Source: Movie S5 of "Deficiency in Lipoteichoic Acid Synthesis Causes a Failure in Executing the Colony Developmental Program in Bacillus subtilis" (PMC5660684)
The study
The authors film Bacillus subtilis colonies growing from single progenitor cells on solid medium, and compare wild type with mutants to find what is needed in the first hours of colony building. Cells form chains; in wild type these are typically arranged as a Y with three arms.

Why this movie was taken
It is a lineage-tracking experiment in an otherwise wild-type strain (GB181) expressing RplA-Dronpa, a photoactivatable fluorescent protein. Dronpa was first bleached in all cells, then switched on by brief 405 nm light only in cells at the tip of one arm. Green marks the activated cells and their progeny; unmarked cells appear dark in the grey transmitted-light image. New signal in non-activated cells could be re-bleached when needed. Single panel, confocal microscope, LB agar, 37°C; stated as one image every 20 min over 2 h. No clock or scale bar is visible in the frames checked, and the time of activation is not given.

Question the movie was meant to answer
Where in the growing colony do the marked cells and their descendants end up?

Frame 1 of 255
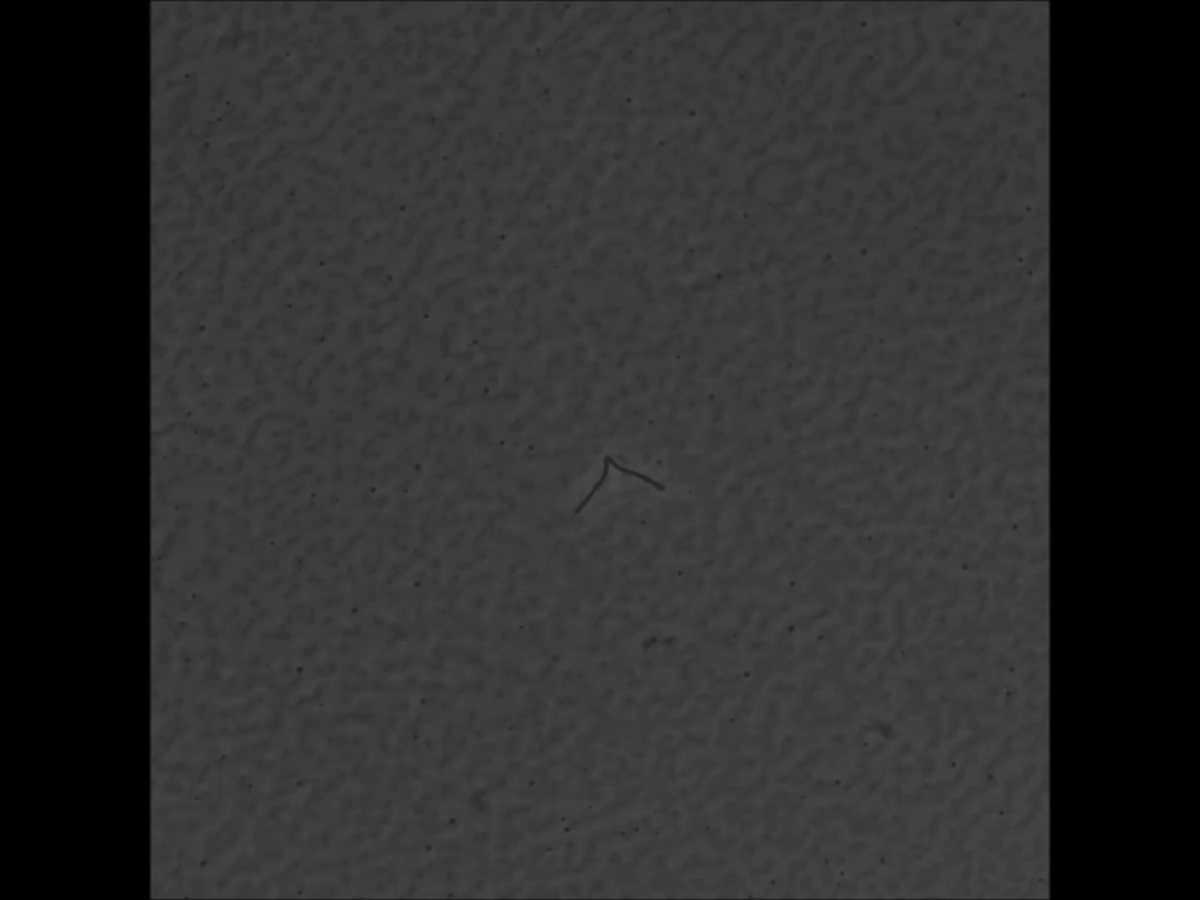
The system is a founding clone of *Bacillus subtilis* on nutrient agar: one progenitor's descendants, which stay joined end to end after division. Each rod elongates by inserting new wall along its sides and then divides across its middle. In this species, daughters remain chained when septal wall is not cut by autolysins, as is common in non-motile cells. If all cells grow, the chain lengthens along its whole length and its ends are pushed outward over the agar, so friction and compression can bend or break it.

The experiment asks whether position in the chain is inherited. RplA, a ribosomal protein, carries Dronpa, which can be switched off and then back on at 405 nm in tip cells only. Activated protein passes to daughters and is diluted by growth, while newly made Dronpa can add signal in other cells.

At present the clone is tiny: a single-file, unbranched chain with two arms meeting at a sharp bend, and no clear third arm of the Y. The kink is probably where the growing chain buckled or partly separated, though one frame cannot distinguish these. No Dronpa signal is visible, so no marked lineage exists yet to follow; the cells appear only as dark, unmarked rods in transmitted light.

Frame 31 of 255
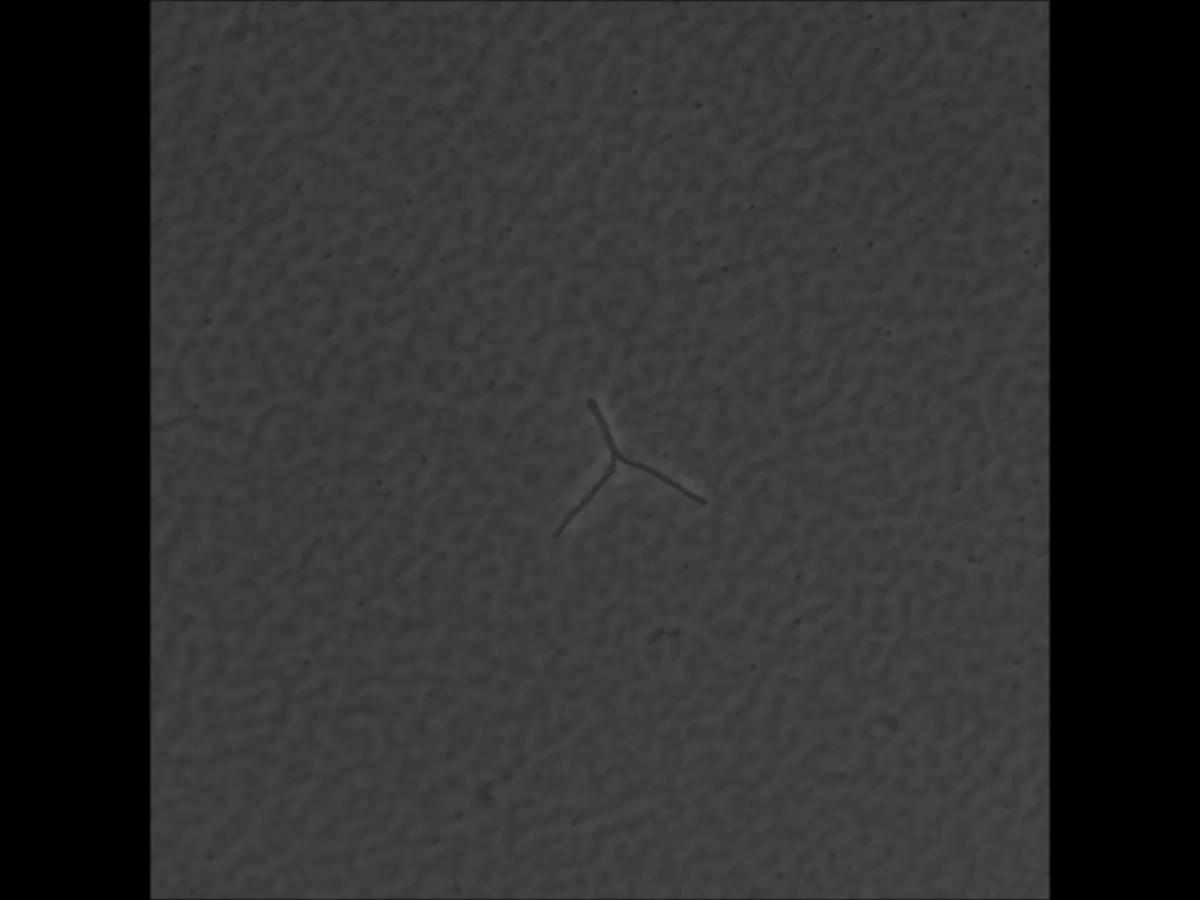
The clone has become a three-armed Y: a third arm now extends from the sharp bend, on the side away from the two existing arms. Those arms have each lengthened by about two-thirds while keeping much the same directions, so total visible length has slightly more than doubled. New length has emerged in the middle of the chain as well as along the arms, so cells are growing within the chain and not at its tips alone.

The bend was thus the birthplace of the new arm. Friction on the agar probably resists pushing the long arms outward, so new length near the bend escapes sideways, either as a folded loop or as broken chain ends sliding past each other. The third arm is about a third wider than the others and absorbs about 1.4 times as much light across its width, which suits two paired strands, though septa and free ends are not resolved. If it is double, the clone has grown about 2.7-fold, nearly one and a half generations.

No Dronpa signal is visible yet, so these frames cannot say which cells supplied the new arm.

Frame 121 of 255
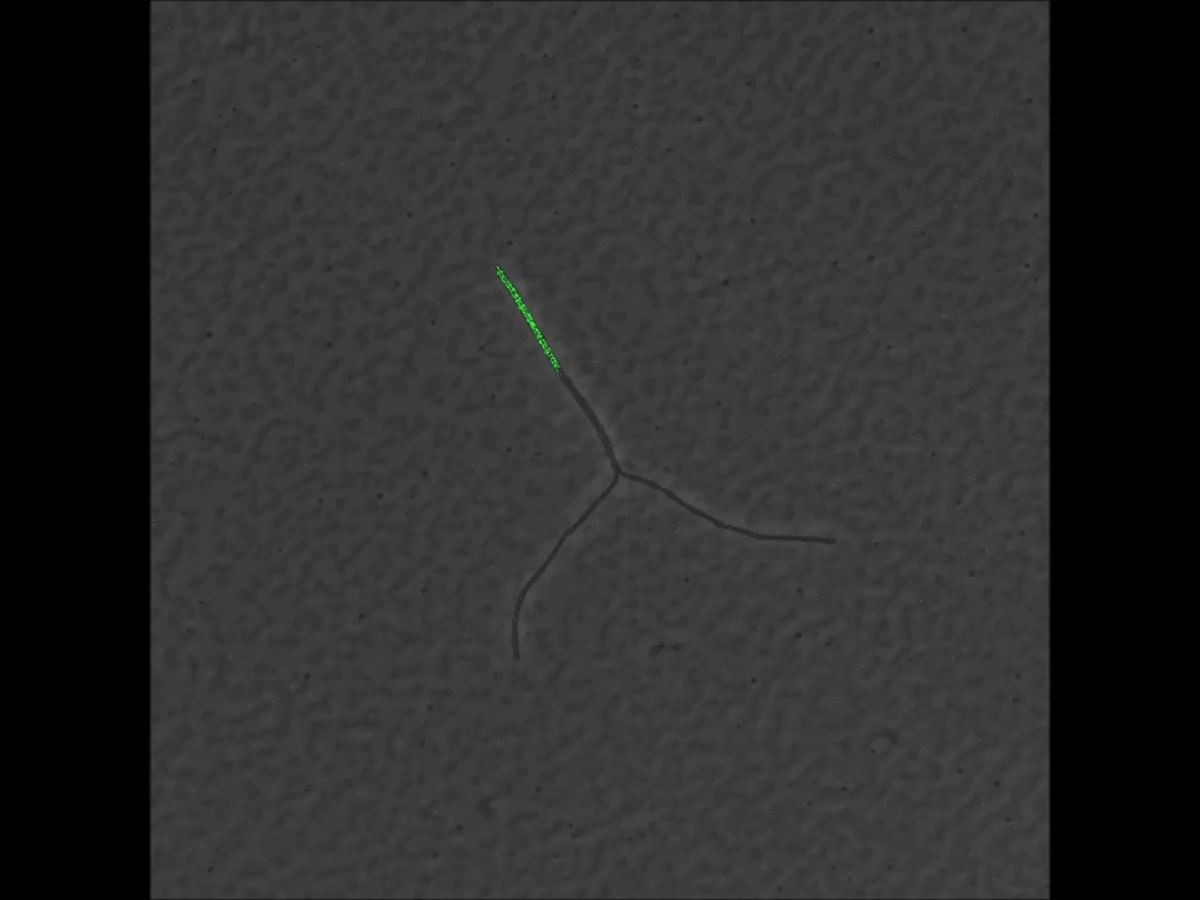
A heritable mark has been placed on the youngest arm, and the marked cells have multiplied in place. Active RplA-Dronpa first appears by frame 61, in the outer 45% or so of this arm and when the clone has grown only slightly since the Y formed. By frame 121 the marked stretch is about four times longer and still fills the outer half, so most marked cells are now progeny. Its sharp inner border fits septa closing off each cell's cytoplasm and siblings staying in order.

Total visible length has risen about 2.7-fold since the Y formed, and the junction has stayed almost fixed on the agar, so new length has pushed all three tips outward. The older arms slightly more than doubled, whereas the youngest grew about fourfold. No unmarked cells are seen inside the marked block, so its own growth supplies much of that extension. The unmarked base, still thicker than the older arms, grew about threefold from frame 61, while the older arms doubled; some of their growth is probably fed through the junction into it. The marked cells may divide faster than the rest, or weakly lit edge cells may make the first block look too short. The older arms now curve, probably because friction resists their outward push.

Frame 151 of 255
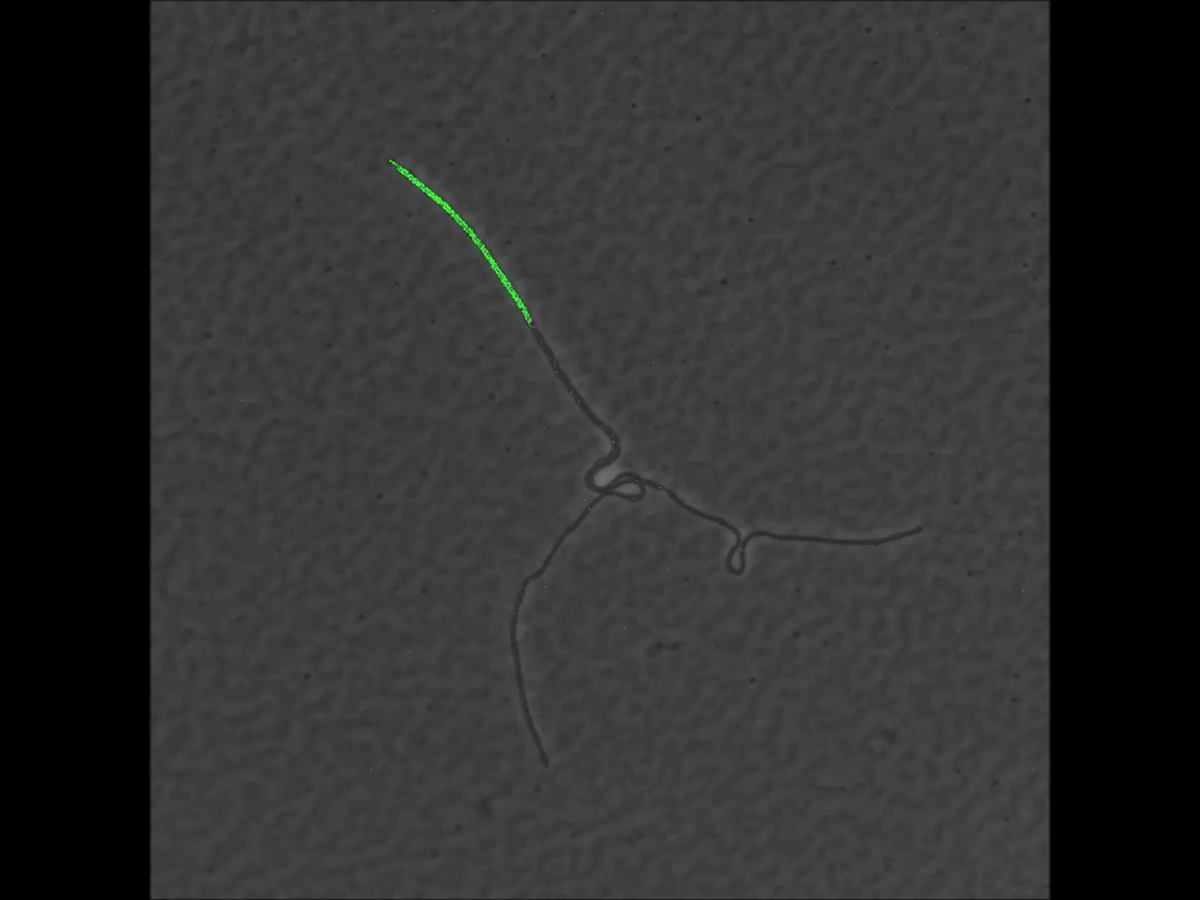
The marked lineage stays at the leading end of its arm: its labelled stretch has grown about 1.9-fold, nearly one doubling, while remaining one unbroken block with a sharp inner border. Inheritance of active RplA-Dronpa by chained daughters explains this, and no marked block appears elsewhere. The unmarked base has nearly doubled and pushes the border outward; that push gives about a third of the tip's advance, and the marked cells' own growth gives the rest.

Growth is now outrunning the arms' ability to slide. The previously fixed junction has buckled into an S-bend and a small loop, and one older arm has thrown a narrow hairpin midway, whereas the outer stretches remain smooth. Compression is probably greatest inside the chain, because cells there must push everything beyond them against friction, while the free ends relieve it by moving. In other *B. subtilis* chains, stress likewise builds from tip to centre and buckling is local (PMC6533293).

Strands look doubled around the opened junction, so the youngest arm is probably a pair of strands rather than a true branch. At its very tip the marked arm narrows and carries about half its usual signal, as if one strand outreaches the other. That suits two staggered free ends better than a closed fold.

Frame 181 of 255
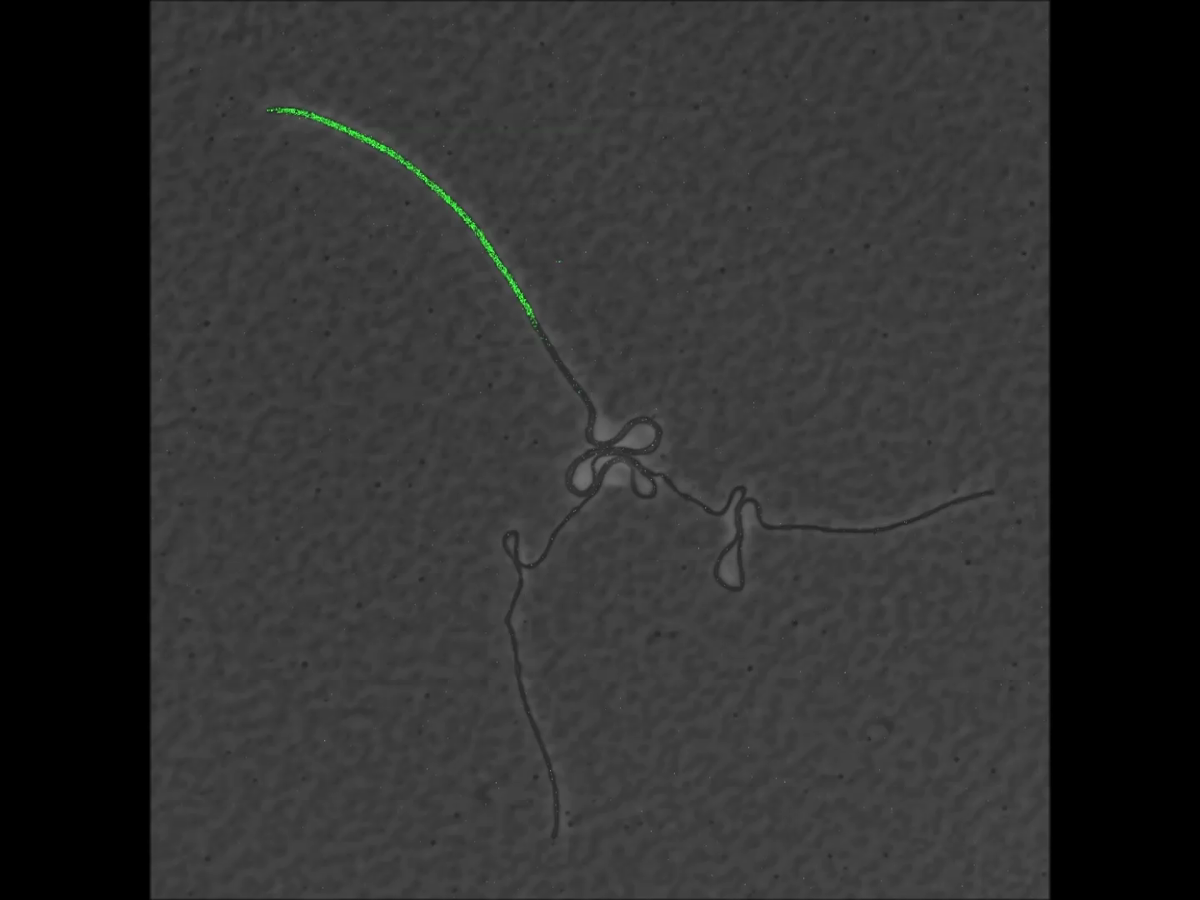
The marked lineage still forms the whole outer part of its arm, and its own growth alone now carries it outward. The stretch holding active RplA-Dronpa has lengthened about 1.6-fold and remains one continuous block, while its inner border has slipped slightly back toward the junction. So, unlike in the previous interval, the base adds no net push: its growth is diverted into the junction, which has opened into several loops as the straight unmarked base shortened. Signal thins out just inside the border, perhaps from weakly activated edge cells or misaligned paired strands, but no marked block appears in the loops.

Both older arms now fold midway: the existing hairpin has enlarged and gained a smaller neighbouring fold, and a new one has formed on the other arm near an earlier kink. The marked arm only curves gently. Being double-stranded is probably not enough to explain this, because thick, apparently double strands of the same arm have folded at the junction. Nearness to a free end, where there is less chain to push, probably matters more. Interior folding thus absorbs unmarked growth, while terminal cells and their progeny stay at the expanding edge.

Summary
A *Bacillus subtilis* clone builds its colony by growing all along a chain whose daughters stay joined, so cell order is largely kept. Agar friction probably resists outward sliding, and the compressed interior folds. From frame 1 to frame 31 the two-armed chain became a Y and slightly more than doubled in visible length; by frame 121 it had grown another 2.7-fold. Active RplA-Dronpa first appears by frame 61, in the outer 45% or so of the youngest arm. The marked stretch then grew about fourfold by frame 121, 1.9-fold more by frame 151 and 1.6-fold more by frame 181, staying one block. Meanwhile the junction buckled into loops, and hairpins formed in one older arm, then in both. The file holds seven distinct images, as expected for one every 20 min over 2 h, and the last is held from frame 181 to the end. Growth from frame 31 to frame 61 is only about 8%, so the spacing is probably uneven, perhaps around activation. The clone passes through roughly four to four and a half doublings, or about 27–30 min each over 2 h.

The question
The marked cells and their descendants stay together at the outer end of their arm, at the expanding colony edge. The movie answers this clearly for this lineage to its end, and only partly as a general rule. Frame 61 shows the starting block, and frames 91 to 151 show it longer and farther out. At frame 181 it is longer still, although its inner border has slipped slightly back toward the junction. Weak signal lies just inside that border, but no marked block enters the loops. Late bright specks are denser on unmarked strands than on bare agar, so they are probably faint signal in those cells, perhaps new Dronpa. The paper's companion movie of cells marked at mid-arm (Movie S6) gives the contrast: that block crumples into folds beside the colony centre while unmarked cells beyond it extend. Position in the arm therefore predicts fate in both colonies, though one colony per case leaves generality untested.

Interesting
The youngest arm is probably two paired strands with staggered free ends. It is thicker than the others, and at frames 151 and 181 its narrow tip carries about half the usual signal. In the wild-type movie (Movie S2) the matching arm has about twice the signal of an older arm and also drops to single at its tip. If so, the marked tip includes real chain ends, perhaps made when the first chain broke at its bend. Fairly sure of the pairing, less of the break; membrane staining at higher resolution, or activating single cells, would test it.

Hairpins arise partway along both older arms while their outer stretches stay smooth. In other *B. subtilis* chains, friction sets a critical length above which buckling is local, and changing agarose concentration changes that length (PMC6533293). I am sure of the folds here; the same cause is likely but not measured. Cutting arms by laser should delay folding.

The marked block grew about as much as the whole clone from frame 121 to frame 181, roughly threefold each. That suggests tip cells lead because they lie where little chain has to be pushed, rather than because they grow faster, although the block may have grown faster just after activation. Moderate confidence; measuring cell lengths and division times by position would test it.

The marked cells show no loss of signal per length despite about twelvefold growth since frame 61, although dilution should lower active Dronpa. Newly made fluorescent Dronpa or repeated activation may top it up, or display scaling may hide the loss. Low confidence; raw intensities, with and without blocking protein synthesis, would help, although the block would also stop growth.

